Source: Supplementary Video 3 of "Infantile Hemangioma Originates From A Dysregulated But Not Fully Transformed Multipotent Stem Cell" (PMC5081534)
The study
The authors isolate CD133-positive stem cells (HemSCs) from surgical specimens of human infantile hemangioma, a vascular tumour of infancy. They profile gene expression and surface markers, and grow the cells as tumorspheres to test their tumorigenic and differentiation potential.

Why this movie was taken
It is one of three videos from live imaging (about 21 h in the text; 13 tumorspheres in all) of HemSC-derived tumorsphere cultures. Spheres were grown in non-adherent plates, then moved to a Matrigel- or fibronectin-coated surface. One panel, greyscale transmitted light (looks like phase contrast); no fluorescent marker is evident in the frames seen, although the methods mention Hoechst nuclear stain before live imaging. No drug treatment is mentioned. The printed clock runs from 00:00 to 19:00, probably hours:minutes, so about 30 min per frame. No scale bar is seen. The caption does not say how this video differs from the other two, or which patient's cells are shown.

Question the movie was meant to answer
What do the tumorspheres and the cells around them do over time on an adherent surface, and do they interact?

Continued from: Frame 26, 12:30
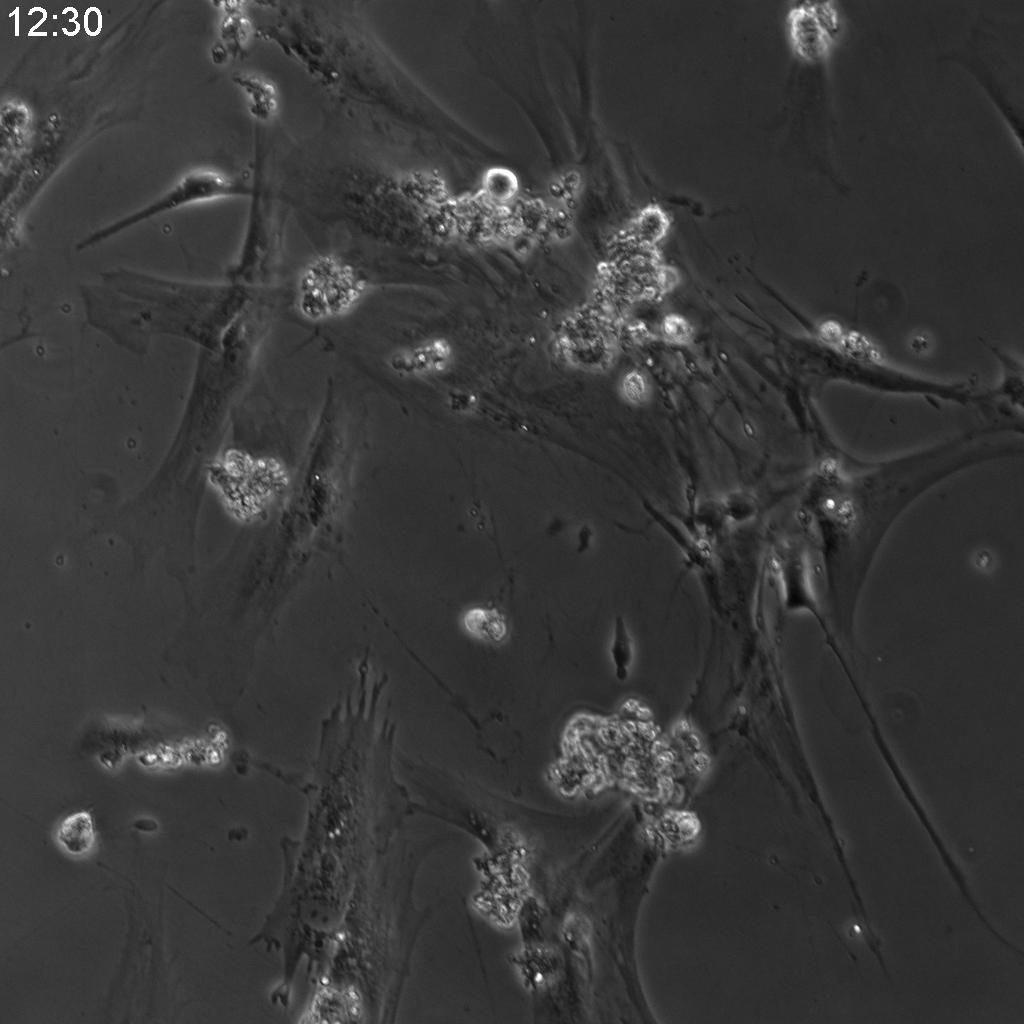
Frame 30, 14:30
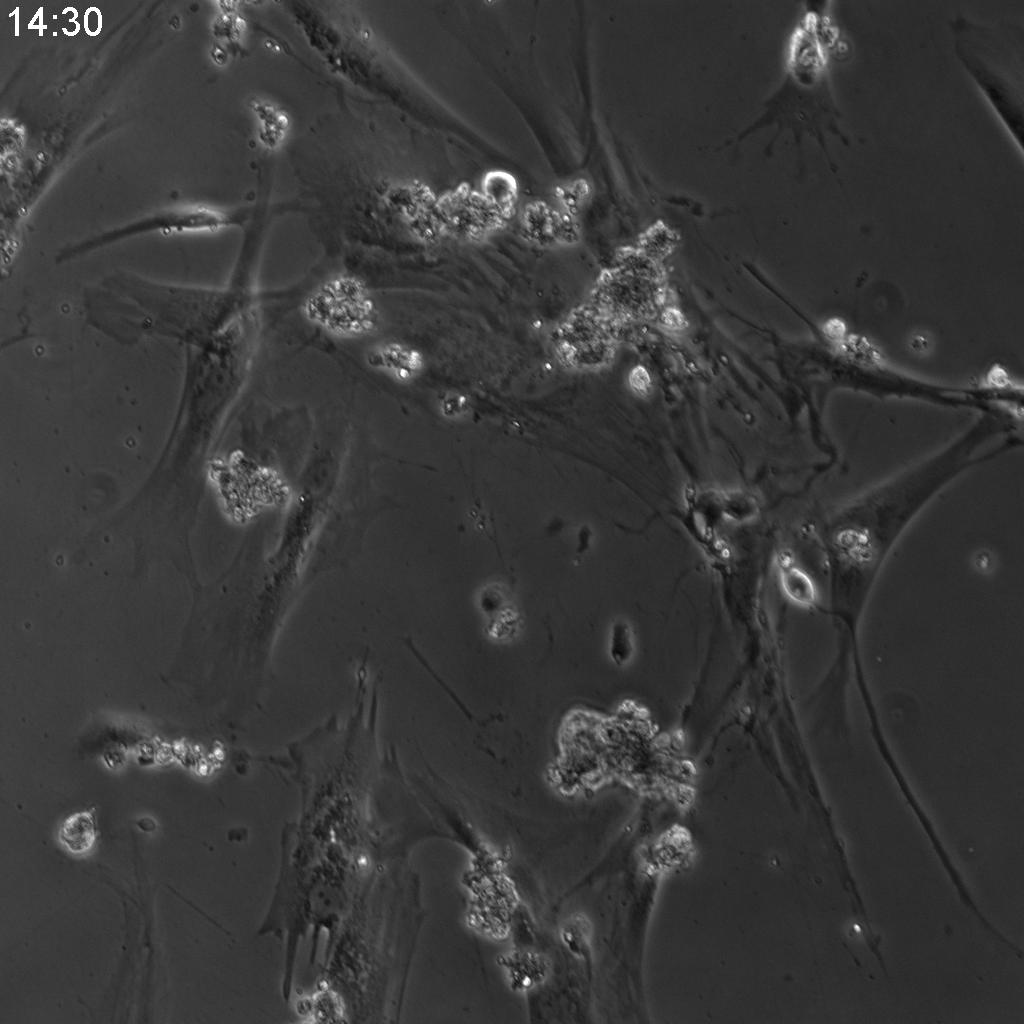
Cells that rounded up are now having different fates. The small central cell changes abruptly between 12:30 and 13:00: the sphere loses its refractile rim and becomes a dark disc with a faint halo, while the granular cluster beside it dims but keeps its texture, and neither recovers by 14:30. A leaky membrane and death after lost anchorage is the likeliest reading; in HeLa cells, necrosis brings rapid membrane rupture and leakage (PMC12384366). The upper-right cell does the opposite. Its thin sheet lengthens and branches until 13:30, probably by actin-driven protrusion, then draws back by 14:00 into a fan fringed with fingers, which may be retraction fibres. Its collapse was therefore reversible. At the right-hand junction a dark, stretched cell shortens into a refractile oval by 13:00; release and pre-mitotic rounding both fit.

Cohesion is uneven. The smaller upper aggregate breaks into lobes and a rounded cluster parts from its end by 14:00, perhaps pulled by the cells beneath. At the large lower aggregate, the bright cluster delivered earlier parts from its underside by 13:00 and moves farther away, whereas the two small clusters on its right stay attached through 14:30. One contact was weak or mere overlap; the other has lasted about two hours. The large aggregates also begin to darken inside from about 13:30, which could be packing, death or focus.

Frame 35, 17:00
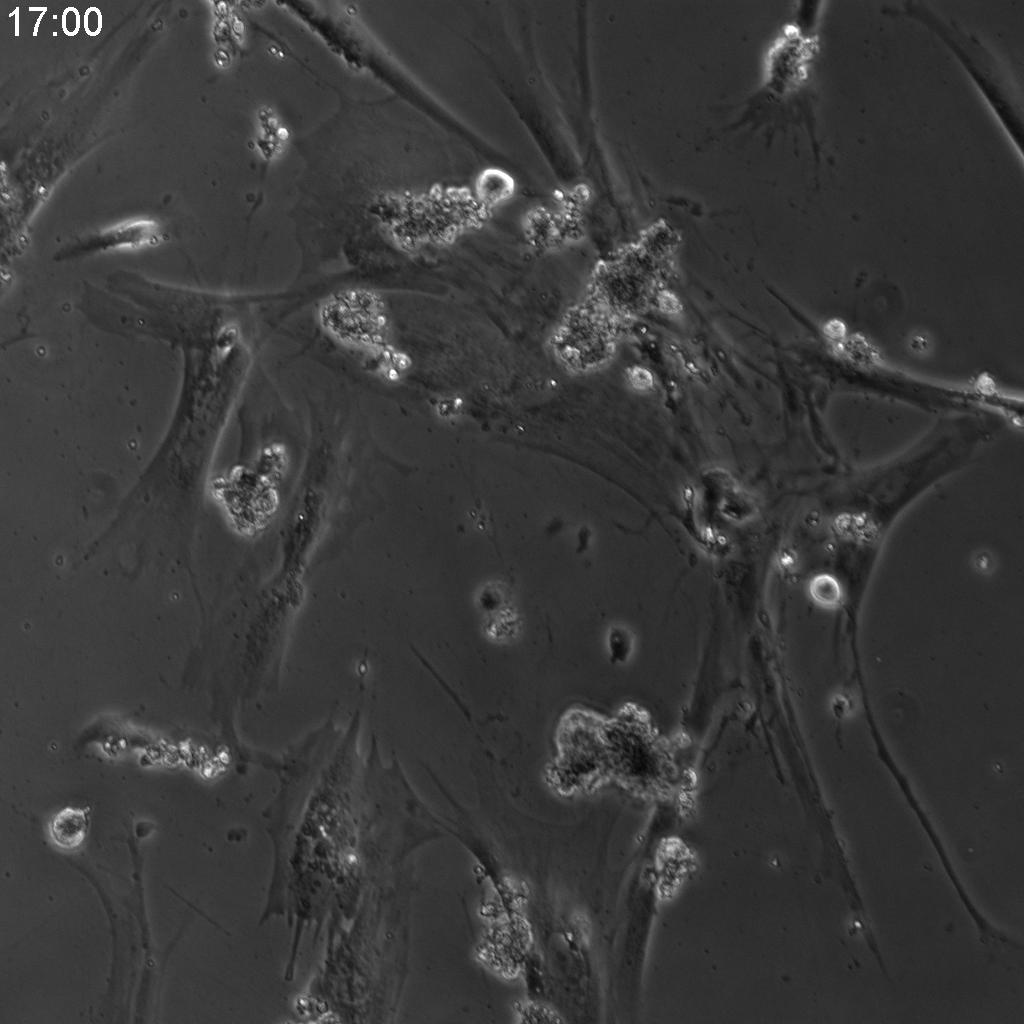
Tension releases two linked processes in the upper-left network almost together. The spread cell's long upper process still reaches the small cluster at 16:00; by 16:30 it is gone, leaving a thin strand below the cluster and a refractile knot at the cell's end. In the same half hour the spindle crossing it loses its inner process and shortens away. Shared timing suggests they were mechanically coupled, with one release triggering actomyosin recoil in both. The cluster barely moves, so it has its own anchorage.

Just to the right, the left-hand aggregate and its small neighbour draw together and touch by 17:00, probably carried by the cell beneath; whether they adhere is unproven. The aggregate below extends a short chain of rounded bodies.

The oval at the right-hand junction becomes spherical without dividing. Four hours after rounding, normal mitosis is less likely than detachment, though mitotic arrest is possible. The collapsed central cell does not recover, supporting death. The two upper aggregates remain unfused.

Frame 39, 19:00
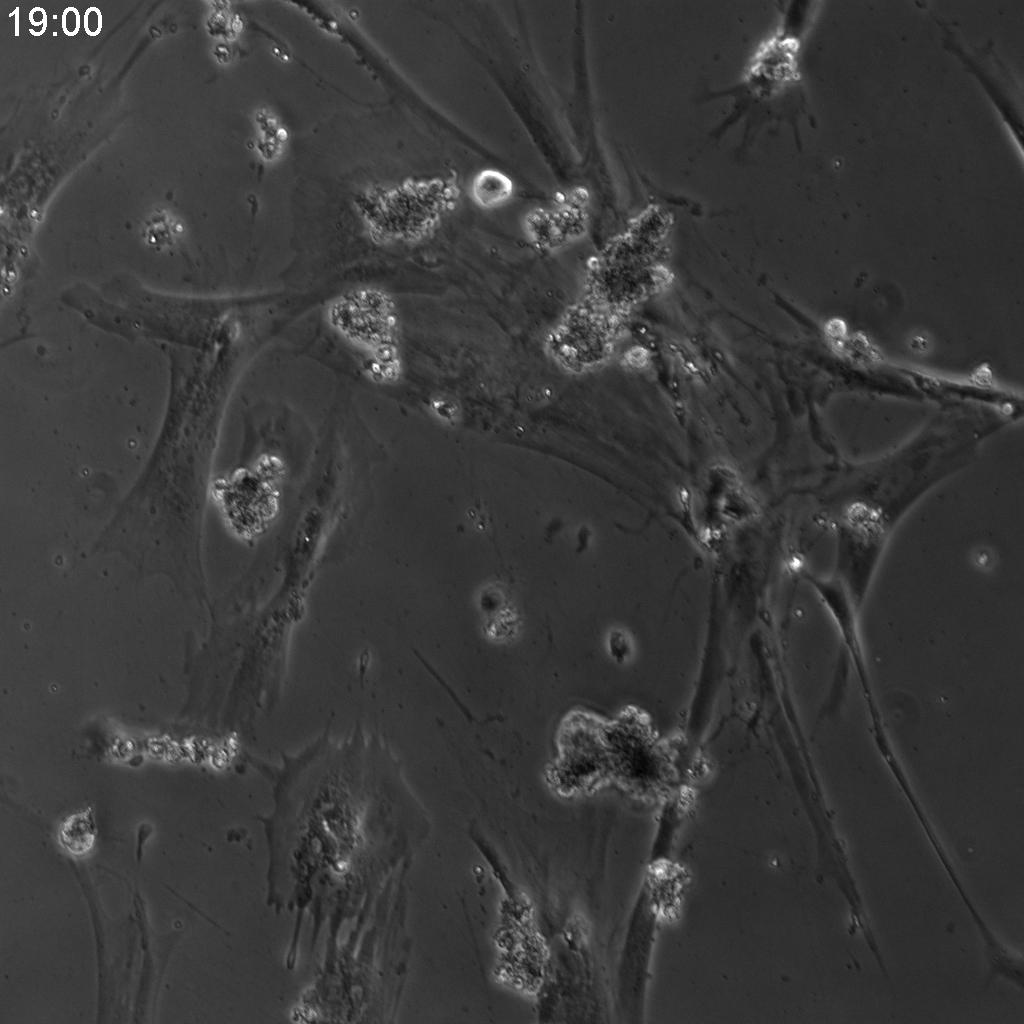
Two cells reach opposite outcomes after rounding. The upper-left spindle, which lost its inner process by 16:30, is a refractile sphere by 17:30 and a cluster of small granular bodies from 18:00. This rapid fragmentation suggests apoptosis, possibly triggered by lost anchorage (anoikis); if so, some granular clusters are dead-cell remains rather than sphere fragments. The spherical cell at the right-hand junction stays round through 17:30, then by 18:00 a dark, tapered body with processes occupies its place, suggesting that it re-gripped the matrix and spread. Its rounding was therefore probably reversible; whether it divided first remains unresolved.

The lower-left spread cell broadens its front into a rounded lamella, probably by actin-driven protrusion. At the large lower aggregate, a dark process from the junction runs past its right edge by 17:30, and two small bodies at that edge shift outward onto it. The cell probably pulls them off, so even the longer-lived contact there was only partly stable.

The left aggregate and its small neighbour stay together and compact, consistent with adhesion. By contrast, the smaller upper aggregate draws away from the stationary round cell from about 18:00, so that contact was weak. The large aggregates end unfused: in this recording, cell traction brings clusters together, but contact often does not last.

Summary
Spread mesenchymal cells grip the coated surface, probably pull against their adhesions and let go at the rear, and this traction seems to move the loosely attached clusters among them. Adhesion is already established at 00:00, with thin flat cells linked around compact aggregates. From 00:00 to 05:30, processes shorten and small clusters shift along with nearby cells; a small central cell meets a cluster by 05:30 and carries it from 06:00. From 07:30 to 10:30, bridges break: a cell retracting by 08:00 leaves its cluster against the large lower aggregate, and a beaded process disappears between 09:30 and 10:00, probably through actomyosin recoil. Several cells then round up, with different outcomes. The upper-right cell collapses by 12:00 and re-spreads between 12:30 and 13:30; the small central cell loses its refractile rim by 13:00, probably dying beside its cargo; a spindle is a sphere at 17:30 and fragments by 18:00, suggesting apoptosis. The large lower aggregate stays nearly in place throughout. The largest masses remain separate to 19:00, while the smaller upper aggregate loses a cluster by 14:00. No division is clearly seen.

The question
The movie answers partly. The surrounding cells crawl, retract and respread, while the larger aggregates mostly stay compact, with no clear outgrowth of flat cells from them. Physical interaction is well supported: clusters travel with retracting cells (05:30, 09:00), two small clusters join the right side of the large lower aggregate by 12:30, and the left aggregate meets its small neighbour by 17:00 and is still joined to it at 19:00. Other contacts fail: the cluster delivered beneath the large lower aggregate by 09:00 has parted by 13:00, and two bodies at its right edge shift onto a passing cell by 17:30. Active attraction, signalling and true fusion are not shown. The aggregates here are looser and more lobed than the dense, smooth-edged spheres in a companion recording. Without a lineage or viability marker, the movie cannot say which flat cells came from spheres, whether they are stem or differentiated cells, or which granular clusters are alive.

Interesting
First, neighbouring processes at upper left release within the same half hour, by 16:30, suggesting that tension is shared between cells. My confidence is moderate, because the intervals are coarse. Cutting one process with a laser, with and without blebbistatin, while imaging every minute would test it.

Second, rounding leads to recovery in some cells and apparent death in others. Remaining adhesion or survival signalling might decide which. I am confident that outcomes differ, but not of the cause. Live caspase-3/7 and membrane-integrity dyes with an adhesion reporter would test anoikis and expose division.

Third, the large lower and upper aggregates darken steadily from about 13:30; the lower one falls from about 1.7 times background brightness to 1.35 by 19:00. This could mean compaction by cell-cell adhesion, or death inside. A sphere in another recording of the study darkens over the same hours while its outlined area changes by only about 5%, so compaction is not obvious there and a shared cause, such as culture conditions or focus, is possible. My confidence in a biological cause is low. Confocal stacks with a viability dye, plus cadherin blockade, would separate these, and mixing two differently labelled sphere populations would show whether touching aggregates exchange cells.

